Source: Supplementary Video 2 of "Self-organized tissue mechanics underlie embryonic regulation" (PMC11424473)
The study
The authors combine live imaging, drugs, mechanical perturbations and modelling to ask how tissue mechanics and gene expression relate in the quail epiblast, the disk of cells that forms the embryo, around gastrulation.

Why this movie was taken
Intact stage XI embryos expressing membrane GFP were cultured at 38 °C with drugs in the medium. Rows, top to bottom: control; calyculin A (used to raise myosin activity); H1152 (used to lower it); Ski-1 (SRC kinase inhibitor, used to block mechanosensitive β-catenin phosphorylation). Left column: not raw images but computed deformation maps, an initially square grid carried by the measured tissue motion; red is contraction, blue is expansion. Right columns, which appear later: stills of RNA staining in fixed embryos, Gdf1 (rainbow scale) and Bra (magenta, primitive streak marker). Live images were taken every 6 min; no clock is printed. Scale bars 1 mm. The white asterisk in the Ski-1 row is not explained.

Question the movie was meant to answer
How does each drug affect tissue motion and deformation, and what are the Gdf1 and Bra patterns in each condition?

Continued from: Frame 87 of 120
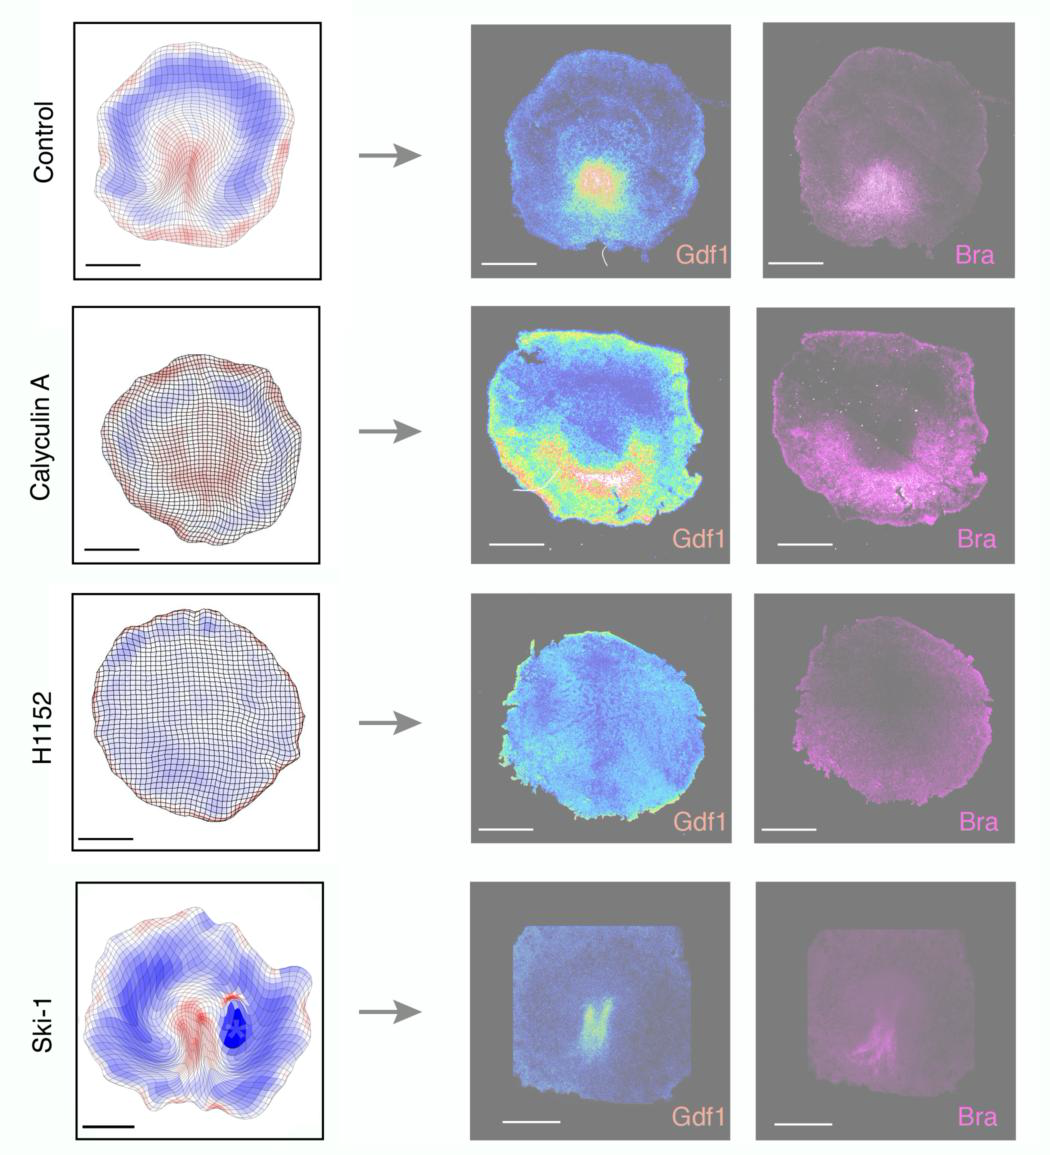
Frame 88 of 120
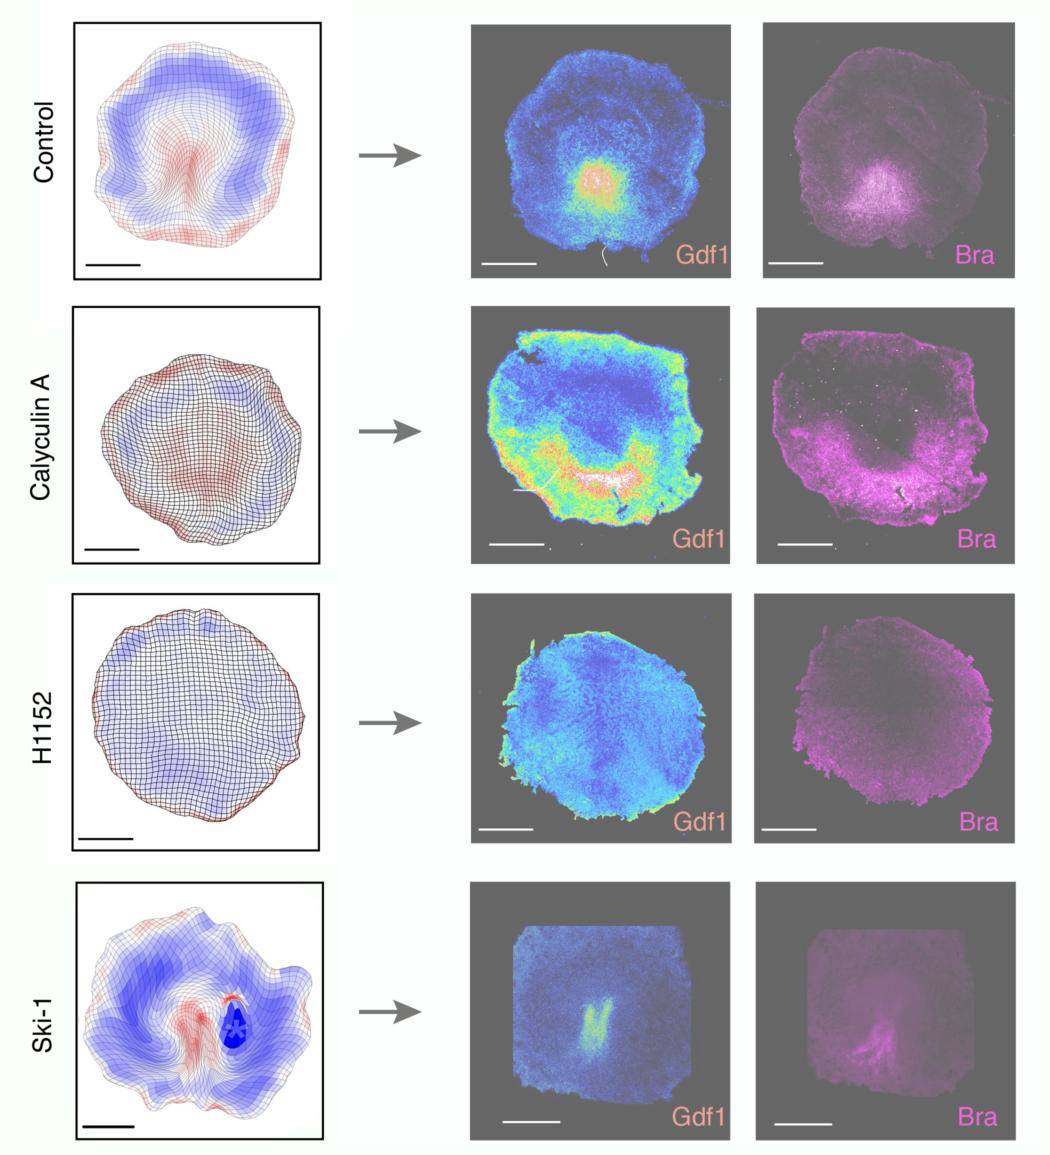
The embryos did not change: the maps are static and the fixed-tissue stills are only clearing further, so the added contrast is not new transcription.

The calyculin A embryo's strongest Gdf1 forms an arc with two horns rising on either side of a low centre. This resembles the crescent of accumulated contraction in its map, which also extends upward on both sides. In the control, both peak contraction and peak Gdf1 are instead gathered near the midline. The match suggests that Gdf1-expressing cells are among the most contractile, or that contraction sustains Gdf1. Stills alone cannot separate these, and the match is only approximate because the stained tissue's outline differs from the map's.

The Ski-1 embryo argues against contraction being sufficient: it has a strong midline contraction but only modest Gdf1 and weak Bra, as expected if SRC activity is needed to turn tension into full expression.

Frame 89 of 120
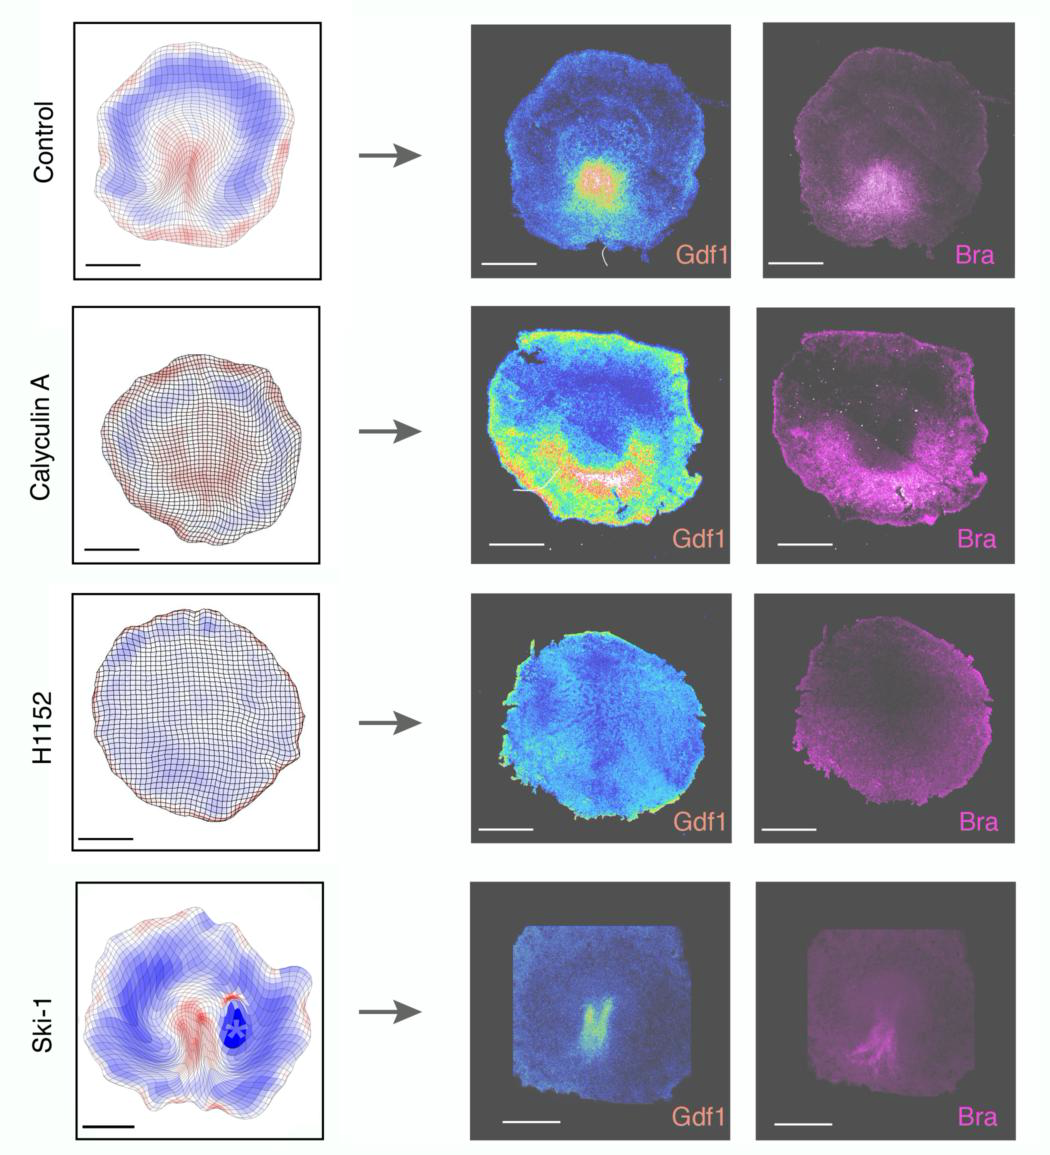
The embryos did not change: the maps are static and the fixed-tissue stills are only clearing further, so the added contrast is not new transcription.

The calyculin A embryo qualifies the match I drew between contraction and Gdf1. Its strongest Gdf1 arc roughly parallels the contracted crescent, but Bra and moderate Gdf1 extend beyond it toward the posterior margin and up the flanks, where the map is near neutral or weakly expanding. Cells therefore probably need not shrink locally to express these genes. Tissue under raised tension can hold its area if its neighbours pull equally hard, and Gdf1, as a secreted signal, could also act on cells outside the contracting region. The maps record deformation rather than stress, so they cannot separate these explanations, and comparing outlines remains approximate. The same limit applies to Ski-1, where midline contraction shows that tissue still converges, but its paired flows were slower than the control's at their peak, and its tension need not be normal.

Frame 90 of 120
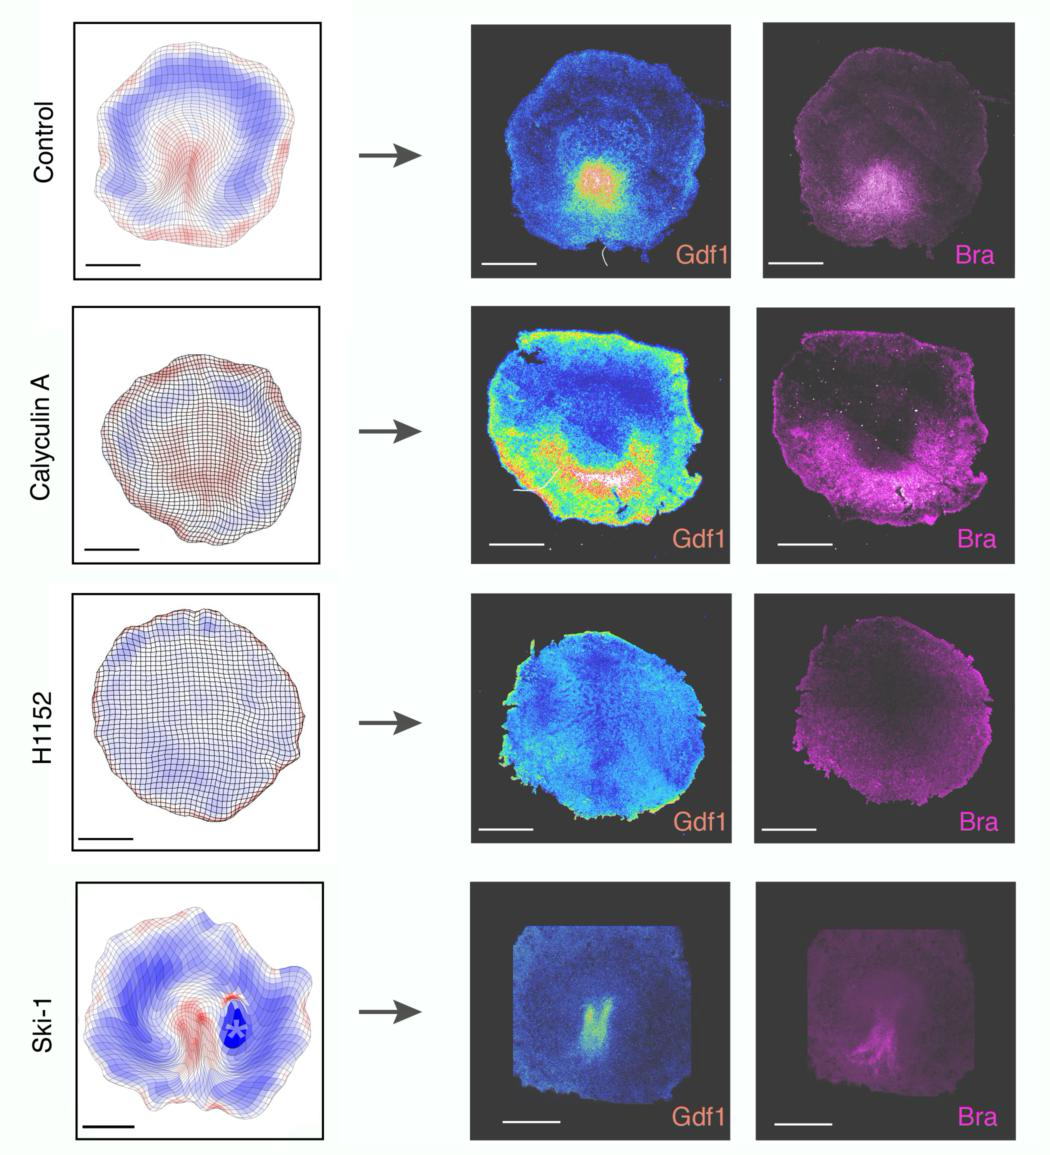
The embryos did not change: the maps are static and the fixed-tissue stills are only clearing further, so the added contrast is not new transcription.

The H1152 embryo shows that its weak Bra does not closely follow Gdf1. Bra continues around the lower periphery and up the right flank and fades toward the centre, whereas Gdf1 is low in part of the lower right flank and about as high in much of the interior as at the edge. Under weak contraction, peripheral cells may therefore hold low Bra through other inputs, such as Wnt signalling, which supports streak induction at the chick margin. Alternatively, both signals may be near background, with stain trapped toward the edge. In the control, by contrast, the strongest Gdf1 and Bra largely coincide in the gathered posterior territory, so contraction probably helps bring the inducing signal and responding cells together.

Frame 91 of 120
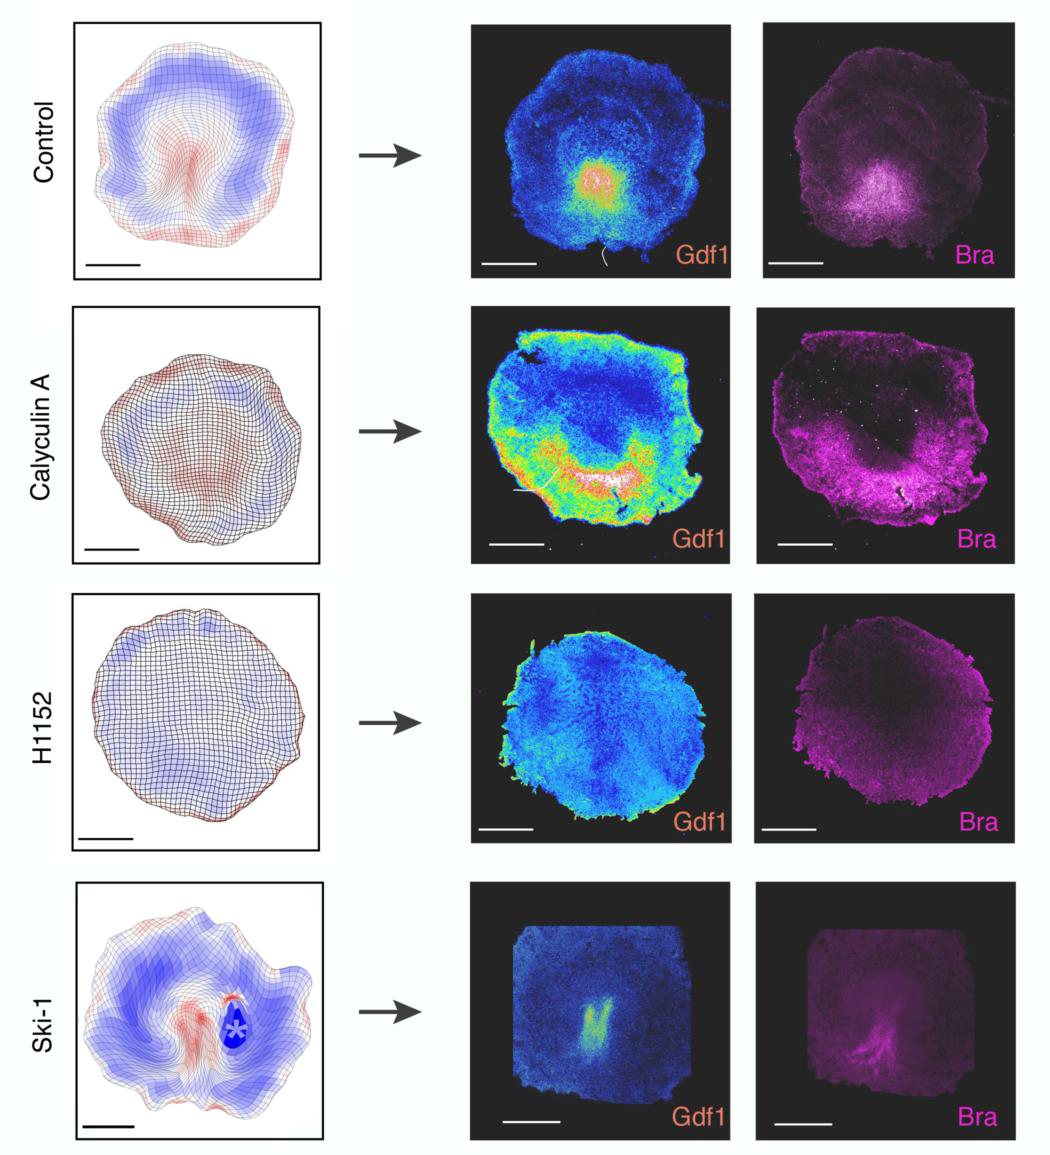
The embryos did not change: the maps are static and the fixed-tissue stills are only clearing further as the veil over them lifts, so none of the added contrast is new transcription.

The darker surround gives a better sense of how much Bra each tissue holds. In the H1152 embryo, the centre is now almost as dark as the empty background, while the lower periphery stands clearly above it. This makes real, low Bra at the edge somewhat more likely than a uniform stain background, although trapped stain near the ragged margin remains possible.

The Ski-1 embryo instead carries a faint haze across the whole piece of tissue, with only the posterior midline fan rising above it. The haze is probably nonspecific, so the fan is the part to read as expression. That keeps the earlier conclusion: convergence persists, but Bra induction appears weak.

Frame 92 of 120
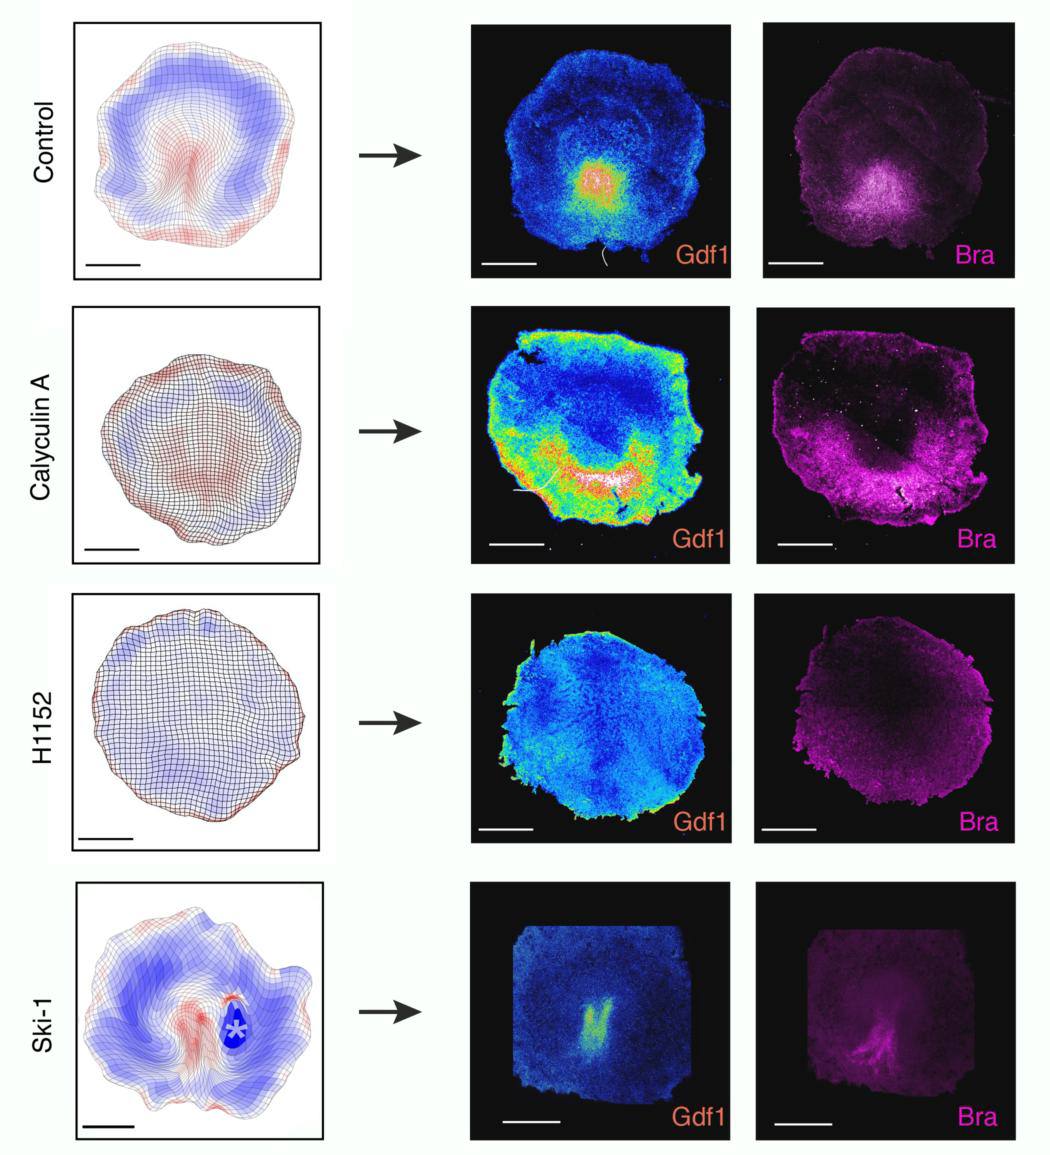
The embryos did not change: the maps are static and the fixed-tissue stills are only losing the last of their veil, so none of the added contrast is new transcription.

The control embryo offers a useful baseline for the H1152 result. Its own tissue outside the streak carries a dim Bra signal, so some of the faint peripheral signal under H1152 could be ordinary background. The lower-left H1152 periphery, however, still looks brighter than most of the control's outer tissue, which keeps weak, ungathered expression plausible.

The Ski-1 haze is less uniform than I described: it brightens softly around the middle of the tissue, beyond the sharper posterior fan. That diffuse part could be out-of-focus signal or low Bra, so only the fan is secure evidence of midline expression.

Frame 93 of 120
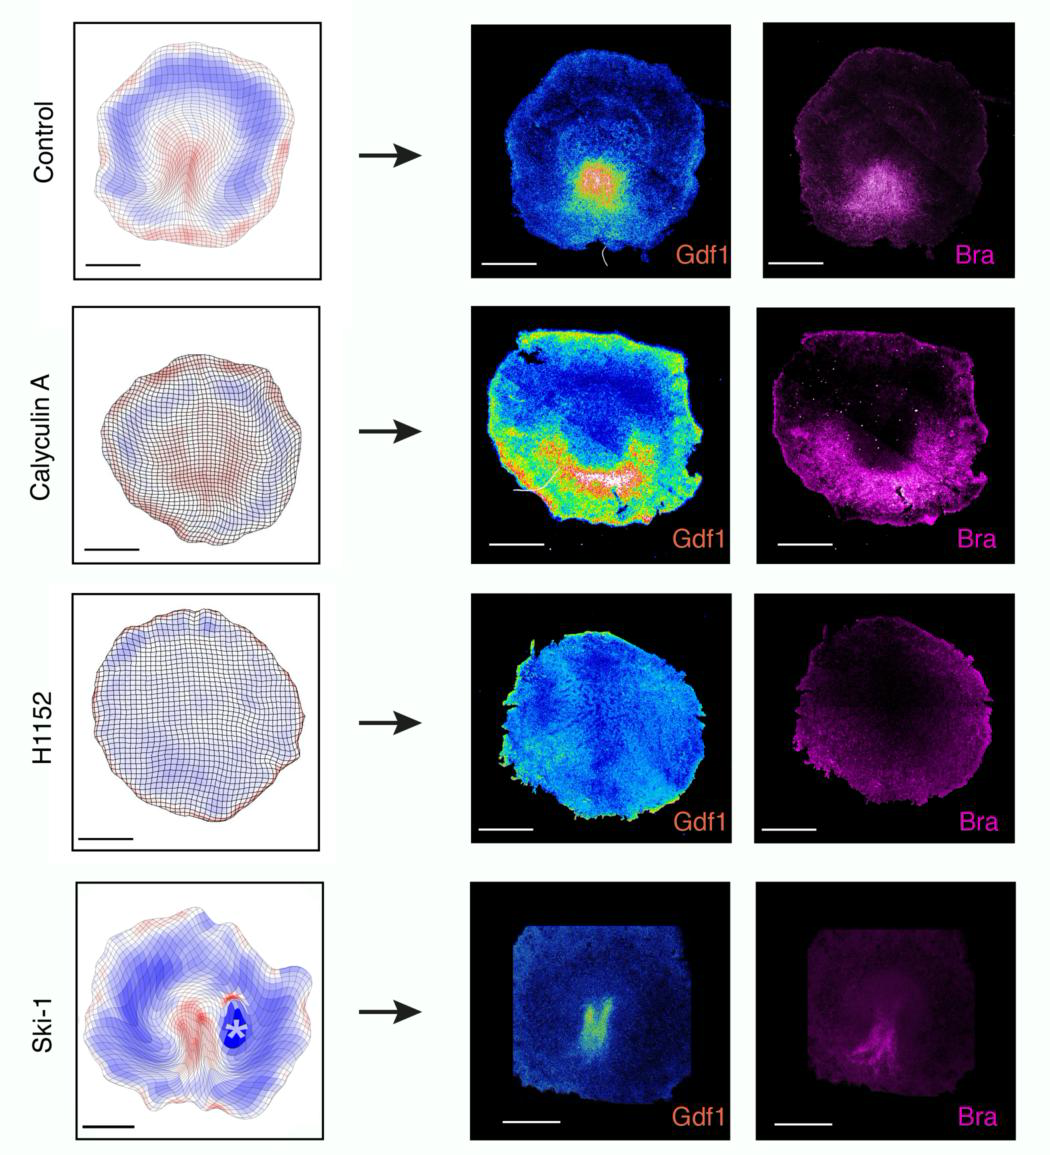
The embryos did not change: the maps are static and the fixed-tissue stills are now free of their veil, so levels can be compared, with the caveat of one embryo per condition and unstated display scaling.

Gdf1 reaches its highest levels in the control and calyculin A embryos, but over a compact posterior patch of about 0.4 mm² in one and a wide crescent with patches along the edge, about 1.2 mm², in the other. Raised myosin activity therefore seems to enlarge the expressing territory more than it raises the peak, although the calyculin A arc touches the top of the scale and may be saturated. The Ski-1 embryo reaches only an intermediate level, in two limbs that diverge anteriorly. These might flank a groove in a forming streak, which would fit continued convergence with limited induction. The H1152 embryo has no comparable peak, yet its even Gdf1 sits above the control's tissue outside the focus, so low expression may have become unpatterned rather than absent, unless display scaling differs. Its centre remains nearly free of Bra signal, supporting a loss of both gathering and strong induction when ROCK-dependent contraction is weak.

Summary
The quail epiblast is a sheet in which contractile tissue pulls on its neighbours, and this movie links that movement to streak genes. The rows do not advance together: some hold images for two frames, and they end at different frames. If each new image is 6 min, they cover about 5.5 h (control), 6 h (calyculin A), 4.7 h (H1152) and 8.4 h (Ski-1).

The control disk first shrank by about 8% (to frame 25, about 1.9 h) as an inner arc contracted below the centre. Paired counter-rotating flows appeared by about 2.8 h (frame 37), and a midline band formed by about 4.8 h (frame 61) while a horseshoe around it stretched and the disk spread.

Ski-1 tissue also swirled and converged, but its flows peaked at roughly half the control's speed, while its disk grew by about 40%. Calyculin A tissue contracted broadly, shrank by about 12%, then shifted contraction to a lower crescent by about 5.7 h (frame 73), without clear swirling or a midline band. H1152 tissue neither swirled nor converged, yet spread by about 16%. Outward spreading thus continued without ROCK-dependent convergence; in chick, edge-cell crawling drives it (PMC12137940).

Fixed-embryo stills faded in over frames 82–93, so they show endpoints, not expression turning on. Gdf1 and Bra were focused in the control, widespread under calyculin A, weak and ungathered under H1152, and weak but midline-organised under Ski-1.

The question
The movie answers the descriptive question clearly, but only partly explains mechanism. Frames 37–85 show paired flows and midline convergence in the control and, more slowly, Ski-1; broad unfocused contraction under calyculin A; and gentle spreading without convergence under H1152. Frame 93 shows compact posterior Gdf1 and Bra in the control, a wide posterior crescent of both under calyculin A, no Gdf1 focus and faint peripheral Bra under H1152, and a short intermediate Gdf1 stripe with a weak Bra fan under Ski-1.

Ski-1 suggests that convergence alone does not secure full expression, though its slower flow weakens the argument. The authors' scheme in Supplementary Video 1 has contractility promoting Gdf1 and tension inhibiting it, so the two should not be equated. Each condition shows one embryo, display scaling is unstated, and neither tension nor β-catenin phosphorylation is shown.

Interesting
1. Ski-1 Gdf1 forms two limbs that diverge anteriorly, unlike the control's rounded focus (frame 93). They could flank a groove, or SRC inhibition could lower midline expression. The shape is clear; its meaning is uncertain. Sections stained for Gdf1, Bra and laminin in several embryos would help.

2. Under calyculin A, Gdf1 and Bra extend into tissue that is near neutral or weakly expanding (frames 89–93). Contractility balanced by equally contractile neighbours, or spread of secreted signal, could explain this. I am moderately confident of the mismatch, since outlines differ. Laser ablation, with staining of the same embryo and mapping onto its grid, could test tension; a Nodal/Gdf1 receptor inhibitor could test signalling.

3. H1152 Bra is weakly peripheral, strongest in the lower half, and does not follow Gdf1, which is low but nearly even and above the control's tissue outside its focus. Wnt input might sustain Bra: in chick, WNT8C is made mainly in the outer extraembryonic tissue (PMC11829775). Even Gdf1 could mean that losing contraction removes both its activation and its tension-based restriction. Confidence is low because stain may be trapped at the edge and scaling may differ. No-probe controls, matched display, and H1152 combined with Wnt inhibition could test this.

